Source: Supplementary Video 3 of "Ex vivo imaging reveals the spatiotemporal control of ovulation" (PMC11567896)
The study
The authors isolate antral follicles from mouse ovaries, culture them on a membrane, add the ovulatory hormone hCG (an LH analogue) with FSH and EGF, and film the follicles live to study how ovulation works outside the body.

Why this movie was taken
To follow the follicle wall, the cells, the oocyte and the follicular fluid together in one follicle. No inhibitor is mentioned. The follicle is from a transgenic mouse: green is a cell membrane marker (Myr-TdTomato), magenta a chromosome marker (H2B-GFP). Red is a 500 kDa fluorescent dextran microinjected into the antrum, the fluid-filled cavity, to mark the follicular fluid. Single panel, confocal. The methods give 10 min between images. The printed clock (apparently h:min) runs from 01:00 to 16:10; its zero is probably hCG addition, but the caption does not say. Some frames are repeated, so the movie may pause. Scale bar 100 µm.

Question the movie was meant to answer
How do the follicle wall, the cells, the oocyte and the labelled fluid behave over time after the hormone stimulus, and when and where does each change?

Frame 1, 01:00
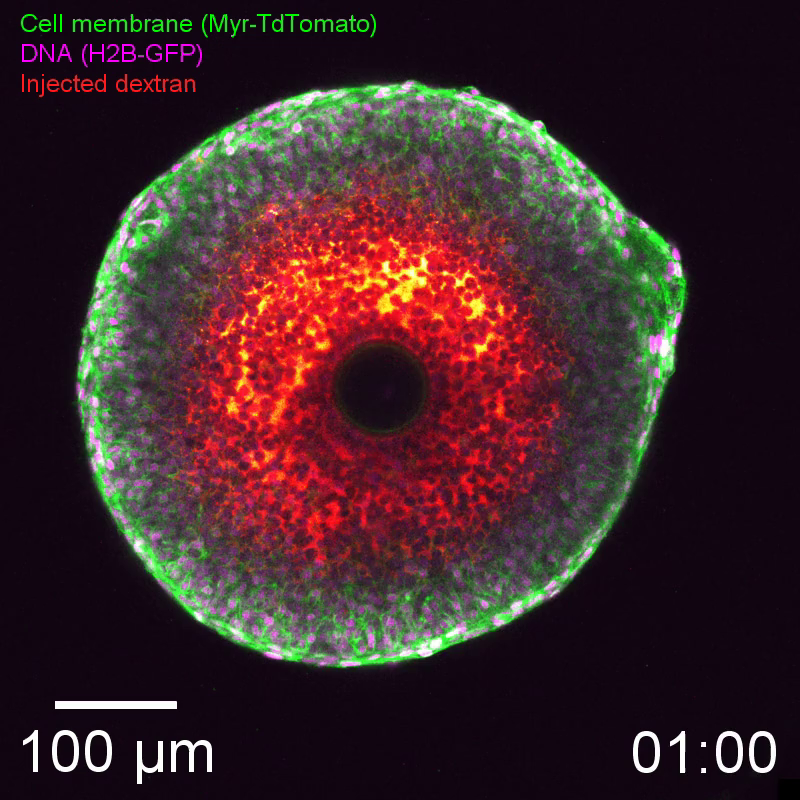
This is an isolated mouse antral follicle. Its outer wall consists of thecal cells, including contractile cells in the outer theca, around a basal lamina. Inside lie mural granulosa cells, the fluid-filled antrum, and the oocyte with its cumulus cells. In vivo, LH acts on theca and mural granulosa cells; EGF-like signals relay it to the cumulus, which secretes hyaluronan and expands while the oocyte resumes meiosis. Proteolysis and contraction of the wall then help it rupture and release the egg. The movie asks when and where these steps change the wall, cells and fluid.

At 01:00 the follicle is intact, roughly 490 µm across, with flattened, membrane-rich cells forming a continuous rim and one local bulge, perhaps attached thecal or stromal tissue. Mural granulosa cells are still densely packed beneath it. Dextran occupies narrow spaces between rounded cells around the oocyte, with larger pools on one side, so antral fluid in this plane permeates a cellular meshwork rather than one open cavity. The outer granulosa and the medium look free of dextran, so no leak is evident. The round oocyte, about 75 µm wide, excludes dextran and sits near the centre. Its chromosomes are too faint to stage meiosis, and depth probably dims the interior.

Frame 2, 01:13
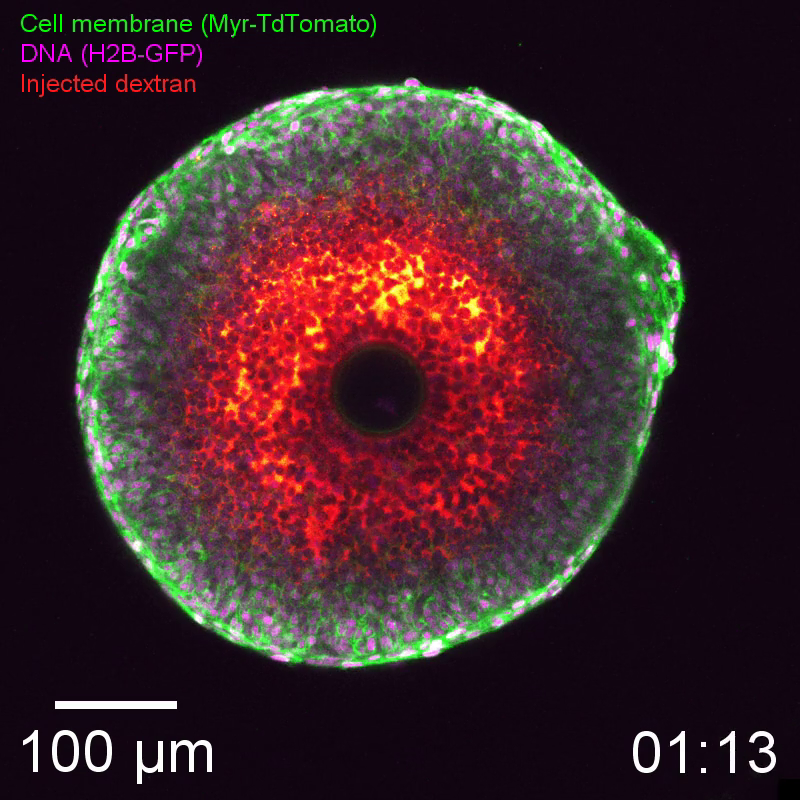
The follicle is essentially unchanged over these 13 minutes. The theca keeps its outline, the local bulge persists, and no dextran appears in the medium, so the wall shows neither rupture nor a measurable contraction. If the clock starts at hCG, this is early: in mice, cumulus expansion and meiotic resumption usually become visible only after a few hours, once signalling and new gene expression have taken effect.

The largest dextran pools stay between the same groups of granulosa cells, suggesting that the fluid is held in a stable meshwork rather than flowing freely. The cells right around the oocyte still leave little room for dextran, as expected of a compact, unexpanded cumulus. Small changes in pool shape could be slight cell movement or a focus shift. A faint H2B-GFP patch off-centre in the oocyte is a little clearer, probably its chromatin coming nearer the focal plane, but it does not show whether meiosis has resumed.

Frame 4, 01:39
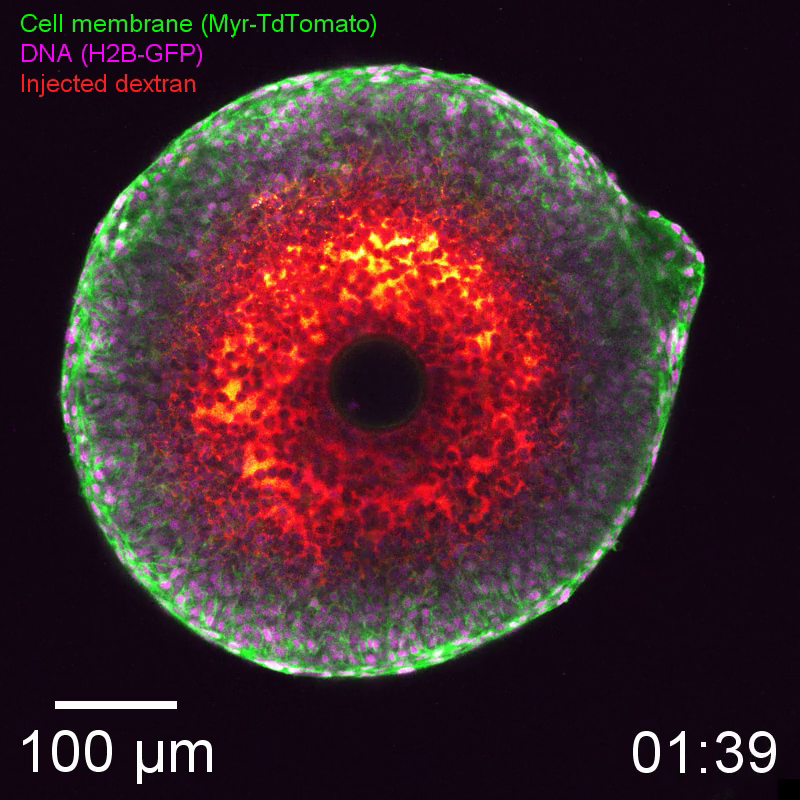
The follicle appears to be enlarging: its section widens by about 5% in 26 minutes, steadily across both steps, and the wall moves outward on all sides. If isotropic, that is about 15% more volume, although part of the gain could come from imaging nearer the equator, since cells along the theca also change. The theca stays continuous and no dextran leaks out, so the wall is stretching rather than failing, and shows no net contraction.

Dextran pools widen and merge between the granulosa cells flanking the oocyte, which weakens my earlier idea of a stable meshwork. Water is probably entering and pushing cells apart, perhaps drawn osmotically by newly secreted hyaluronan, though dextran cannot show this directly.

The cumulus cells touching the oocyte remain compact. The oocyte itself barely changes size, and its faint H2B-GFP patch now lies near its edge. That could be chromatin movement, oocyte rotation or a focus change, so meiotic resumption remains unproven.

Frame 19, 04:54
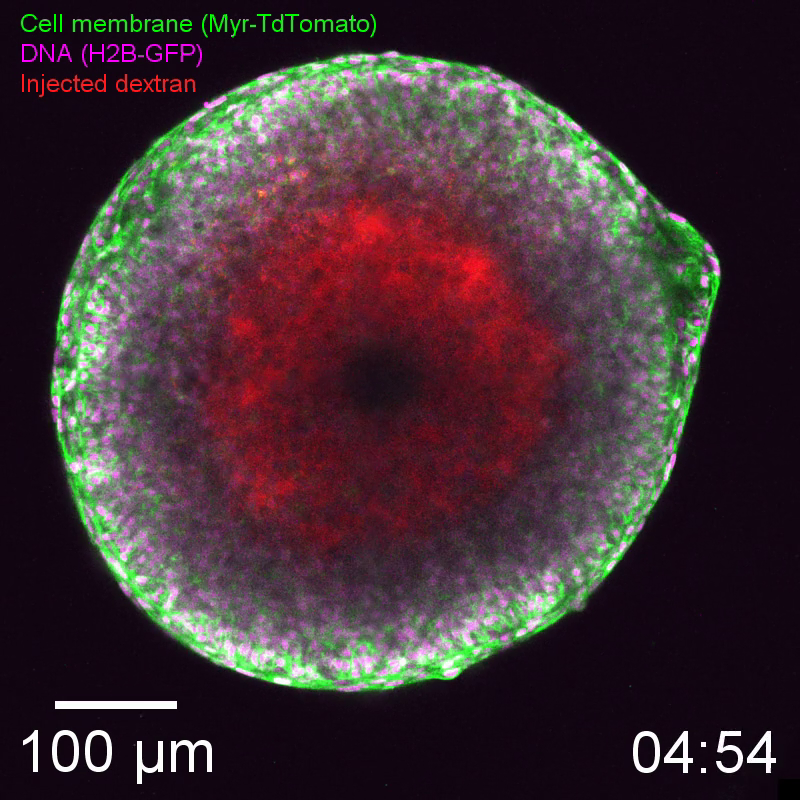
The follicle keeps expanding but much more slowly, adding about 4% to its diameter in just over three hours. Most of that gain comes before about 03:50, followed by a near plateau, so net fluid uptake is probably slowing or the stretched wall is resisting it. The theca stays continuous and no dextran appears in the medium, so the follicle remains sealed.

Inside, the dextran dims progressively, and the pools and cell-shaped gaps blur into a diffuse core. Incoming fluid could dilute the dextran while matrix secretion loosens the cells, but a roughly 12% volume gain, if isotropic, seems too small to explain such dimming. The oocyte's outline also blurs and its shadow shrinks while peripheral cells stay sharp, so deeper imaging, scattering and bleaching probably contribute.

The oocyte's H2B-GFP patch is still visible at 02:18 but fades over the next hour. Germinal vesicle breakdown is plausible at this time in mice, but neither it nor cumulus expansion can be established here.

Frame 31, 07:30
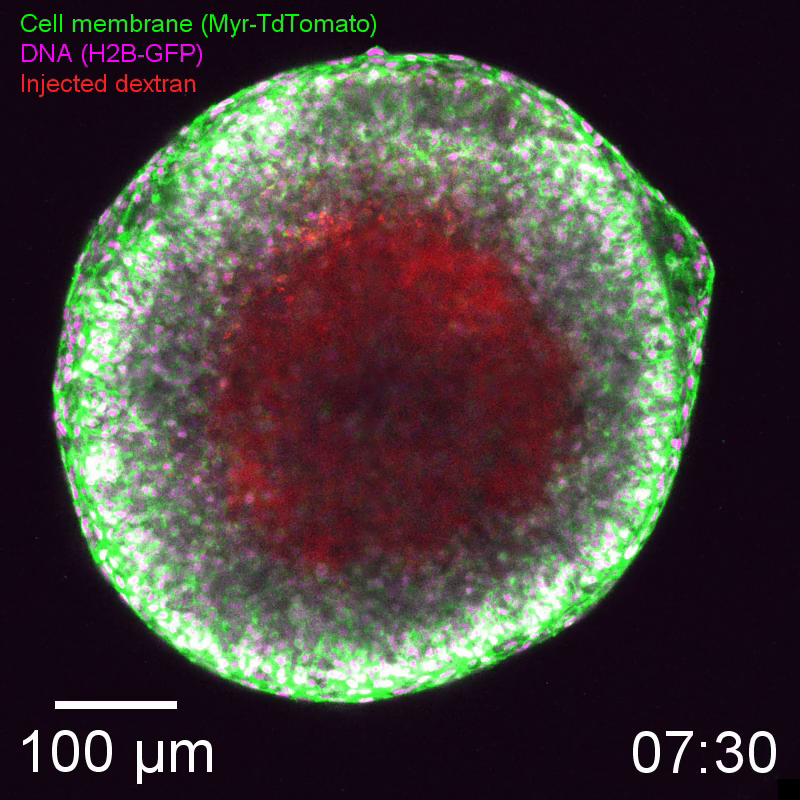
The follicle is still sealed and at its maximum size, which it reaches at about 06:50 to 07:20: its section lengthens by only about 2% along one axis, with no gain across the other. The theca therefore holds the expanded volume without rupture or sustained contraction, and no dextran appears outside.

Most change is internal. The oocyte's dark shadow loses its edge, and by about 06:40 only a broad dim patch remains, in the same central place and still clearly poorer in dextran than its surroundings at 07:30. Scattered H2B-GFP nuclei become faintly visible across the dimming, more uniform dextran core. The oocyte has therefore probably stayed near the centre, blurred by depth or slightly out of plane, while cumulus cells disperse in hyaluronan around it.

Mural granulosa cells become brighter and resolvable deeper in, so worsening scattering or uniform bleaching alone no longer explains the interior changes; looser, clearer tissue or a focus shift is possible. Small dextran-rich spots persist along one inner granulosa border, probably trapped fluid or endocytosed dextran.

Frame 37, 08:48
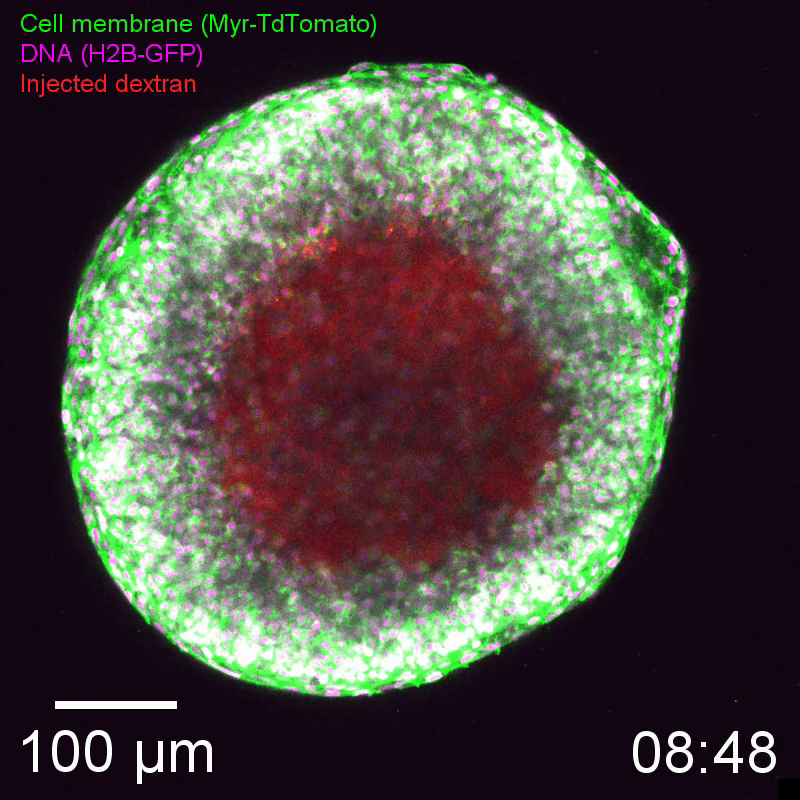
The follicle has turned from holding its size to shrinking. Its section narrows by about 5% across the bulge and 3% along the other axis, gradually and a little faster after about 08:20. This trend lasts through the whole interval, so it is more than flicker, and it is the first sustained inward movement of the wall. Contractile cells of the outer theca have probably begun to tighten; contraction triggered by endothelin-2, probably of theca externa or vascular smooth muscle, is known to help mouse follicles rupture (PMC5429765). A plane drifting off the equator would also shrink the section, and the changing cells along the rim keep that possible.

The wall stays closed and no dextran reaches the medium. If volume is really falling, water must be leaving without the large dextran; otherwise the follicle is lengthening out of plane. The dextran core narrows by about 3–4% and loses its brighter patch, so the fluid looks more evenly mixed rather than concentrated. Mural granulosa cells now fill a denser, better-resolved band around it, consistent with compaction or a shifted plane. Only a dim, edgeless central patch hints at the oocyte.

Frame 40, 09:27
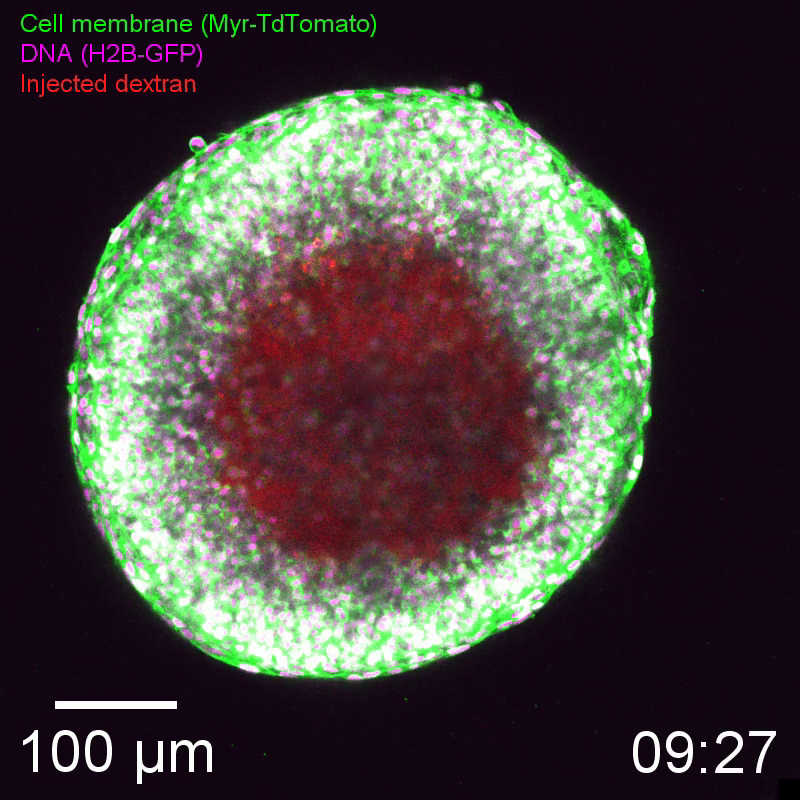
The follicle is now contracting clearly and faster than before. Its section shrinks by about 6% along both axes in 39 minutes, at roughly 2% per 13-minute step, bringing it down to about 490 µm. If isotropic, that is about 15% of its volume. The wall draws in around the whole perimeter, the bulge flattens, and a few rounded cells now stick out from the theca, as if a tightening layer were crowding them outward. This suggests coordinated shortening of contractile outer thecal cells.

Focus drift becomes less likely as the whole cause, because the dextran-rich spots at the inner granulosa border stay recognisable while the wall closes in. The dextran core also narrows, by about 5%, and mural granulosa cells look more tightly packed, consistent with force reaching the interior. Yet no dextran appears outside, so the wall is still closed to it. Water and small solutes may be squeezed through the wall, although the dextran does not visibly brighten to confirm concentration. The oocyte is still no more than a dim central patch.

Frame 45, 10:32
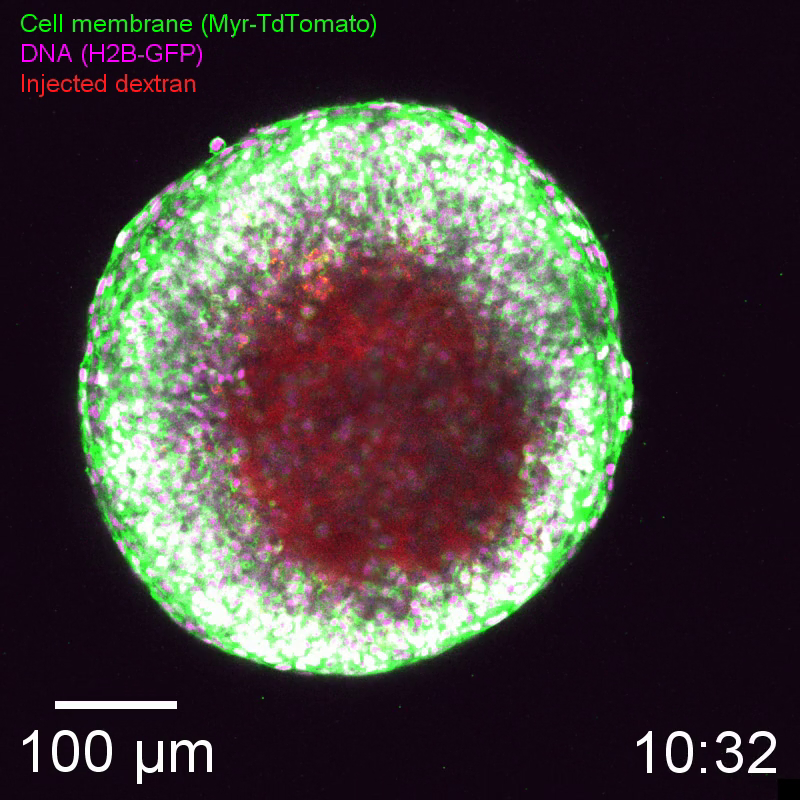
The follicle keeps contracting, but the pace eases. Its section loses about 5% across the former bulge, to roughly 465 µm, and 3% along the other axis, to about 480 µm. The latter nearly stops changing after about 10:06, while the bulge side still creeps inward by around 1% per step. The theca smooths out most of the bulge by 09:53, leaving a rounder outline with one small bump, as sustained tension in the outer theca would do to a more compliant region.

The wall is now becoming lopsided. Along one arc, away from the former bulge, granulosa plus theca thins from roughly 70–80 to 50–65 µm, mostly after 10:06, while the opposite side stays at about 110–130 µm. The dextran core shifts about 10 µm toward this thinner arc. Contraction therefore seems to be pushing the contents toward one weaker sector, although no dextran escapes and the follicle stays sealed.

Dextran-rich spots at the inner granulosa border brighten and cluster around individual cells, which favours local uptake or trapping over leakage. Scattered nuclei are clearer within the core, perhaps dispersed cumulus or granulosa cells. The dim central patch that hinted at the oocyte is gone by about 10:19.

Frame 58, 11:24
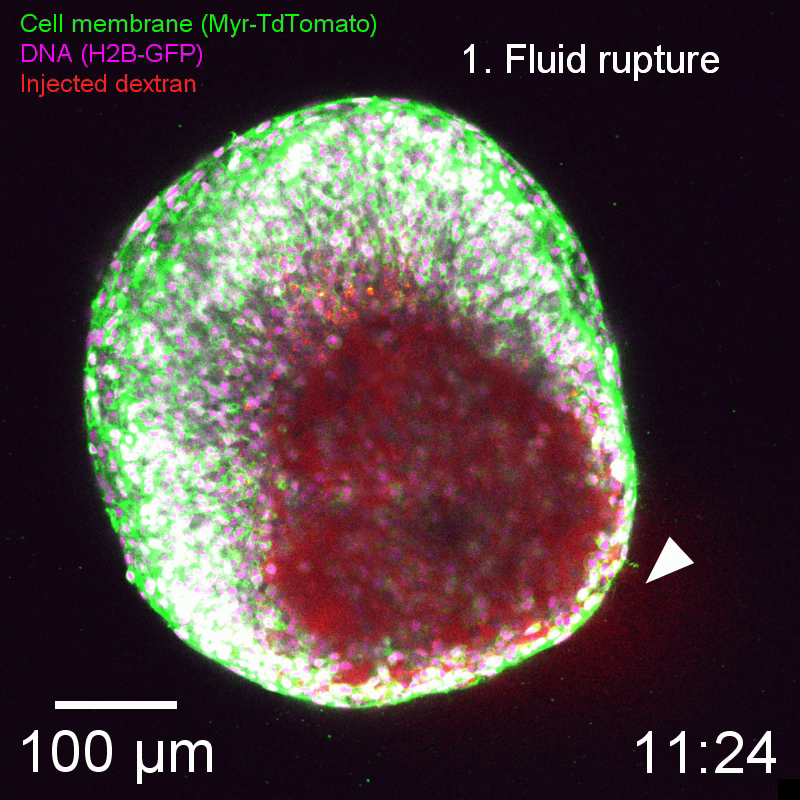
The follicle wall has now begun to fail, on one side, and follicular fluid is escaping. By 10:58 the dextran core has shifted further toward the arc that was already thinning, and the mural granulosa there is separating, letting bright streaks of dextran reach the base of the theca. At 11:11 the streaks have widened and a faint dextran halo appears in the medium just outside this arc, the first leak and the moment the movie labels fluid rupture. By 11:24 it is a diffuse plume, about six times brighter.

Granulosa plus theca there thins from roughly 65 to 30 µm, while the opposite granulosa thickens. The section lengthens by about 6% but barely changes in width, so overall shrinkage has given way to local bulging. Thecal tension probably pressurises the contents, which push out where the wall is weakest; local proteolysis, known from in vivo ovulation, may weaken it, though a shifted or tilted plane could exaggerate the asymmetry.

No open gap or expelled cell mass is visible, and the follicle has not collapsed, so the breach is probably small or out of plane. A dark patch in the core could be the oocyte, but is not identifiable.

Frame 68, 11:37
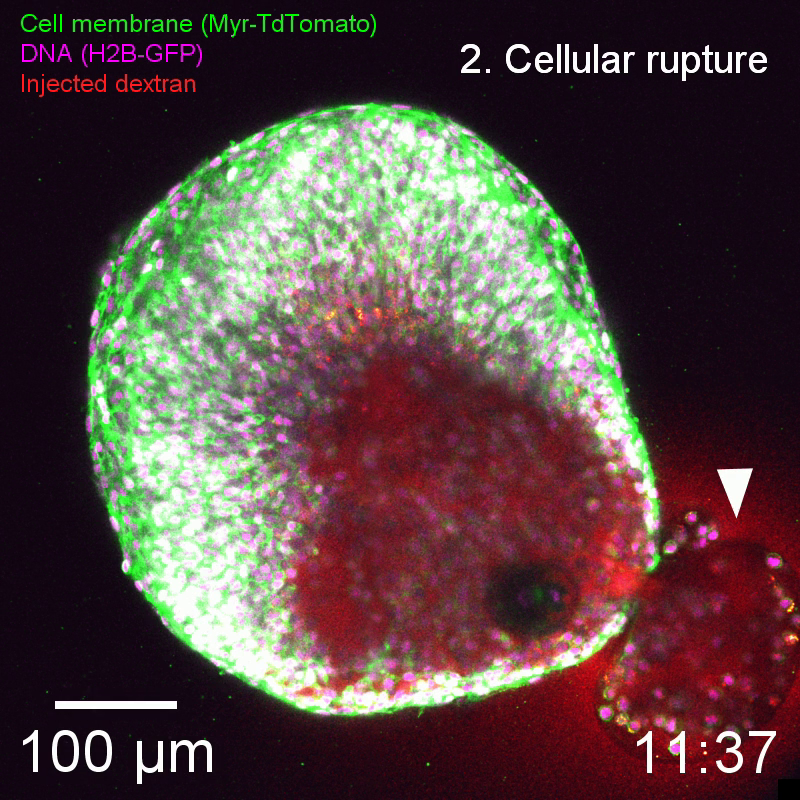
The follicle has now ruptured fully at the thinned arc and is expelling cells as well as fluid, with the oocyte next in line. About 26 minutes after the first trace of leak, the theca and granulosa have parted to form an opening roughly 35–50 µm wide. Dextran is brightest in this throat and spreads widely into the medium.

A coherent mass at least 150 µm across bulges out, carrying rounded, widely spaced cells. Its sharp border and partial exclusion of the surrounding dextran suggest cumulus or granulosa cells held in an expanded hyaluronan gel, though neither identity nor matrix is labelled.

The oocyte is recognisable again, about 70 µm wide and inside near the opening, so the dark patch at 11:24, nearly 100 µm farther from the exit, was probably the oocyte on its way. Two H2B-GFP spots with some Myr-TdTomato between them lie over its blurred shadow; they could be its chromatin or overlying cumulus cells, so they do not stage meiosis.

The opposite granulosa thickens and the core shifts toward the exit, yet the follicle keeps its overall size. Stored pressure and thecal tension are probably driving the contents out.

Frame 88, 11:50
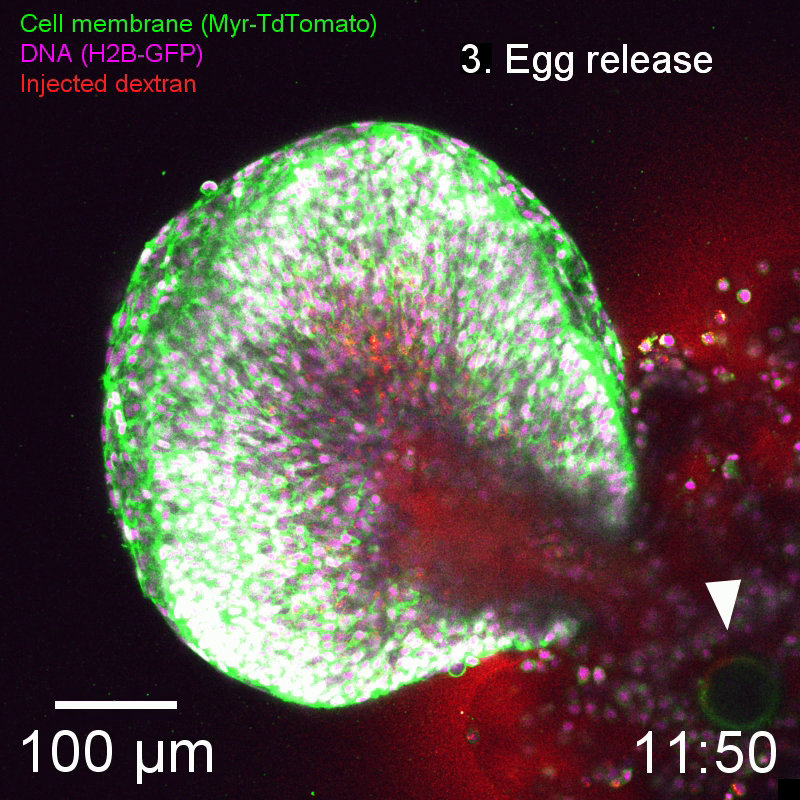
The follicle has now released its egg. Within 13 minutes the oocyte travels about 190 µm, from just inside the throat to about 150 µm beyond it, where its Myr-TdTomato-labelled surface forms a ring about 65 µm wide. Rounded, widely spaced cells surround it, as expected of an expanded cumulus matrix, although some may be granulosa cells. No H2B-GFP is visible in the egg in this plane, so its meiotic stage remains unknown.

The opening widens to roughly 80–90 µm, now broader than the egg, probably because the outgoing mass stretches it and the torn theca retracts. The earlier bulging mass becomes a broad spray of cells and dextran.

As its contents leave, the follicle shrinks by about 4–5% in both width and length, and the dextran core narrows to a funnel. Theca and most mural granulosa stay behind, the latter thickening inward. Thecal contraction and elastic recoil probably drive this expulsion together, but without force or inhibitor data they cannot be separated.

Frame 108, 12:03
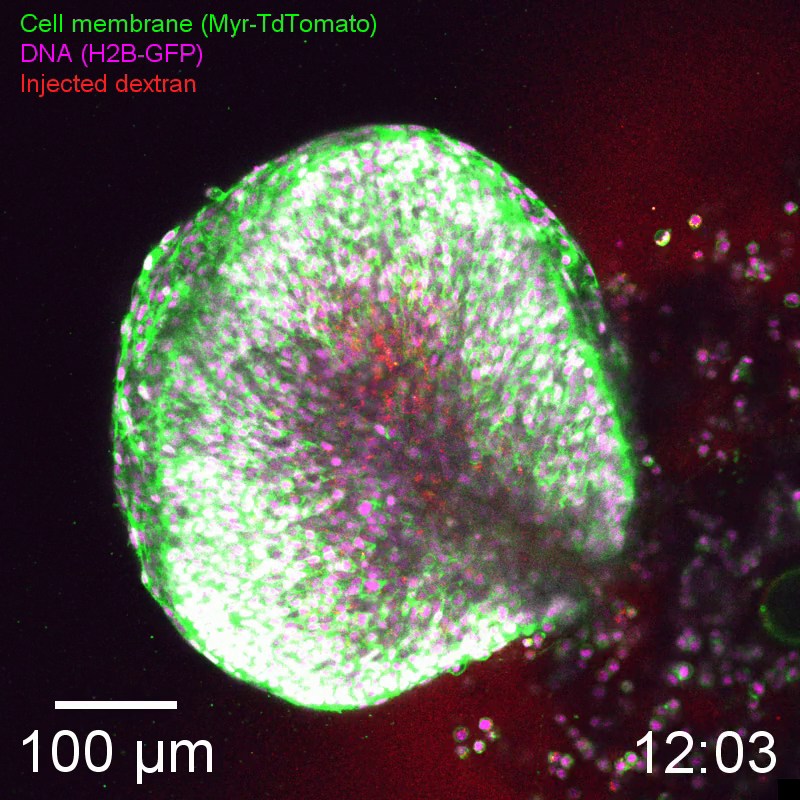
The follicle has now largely emptied, and expulsion is giving way to slow drift and closure. The free dextran that filled the funnel is almost gone, and mural granulosa cells occupy much of the space it held, so the antrum is collapsing. The dextran plume in the medium also dims as it disperses. Dextran-rich spots persist among the inner granulosa cells after the free fluid has left, which strengthens the case for uptake or firm trapping.

The opening narrows from about 85 to 50 µm as its lips come together, probably because the outgoing mass no longer holds it open and the theca is still tense or recoiling. The section loses only about 2% more in width and nothing in length, so most shrinkage accompanied egg release itself.

The egg moves about 90 µm, mostly sideways rather than farther out, as expected of an egg no longer being pushed. Released cells stay widely spaced around zones that exclude dextran, probably hyaluronan gel.

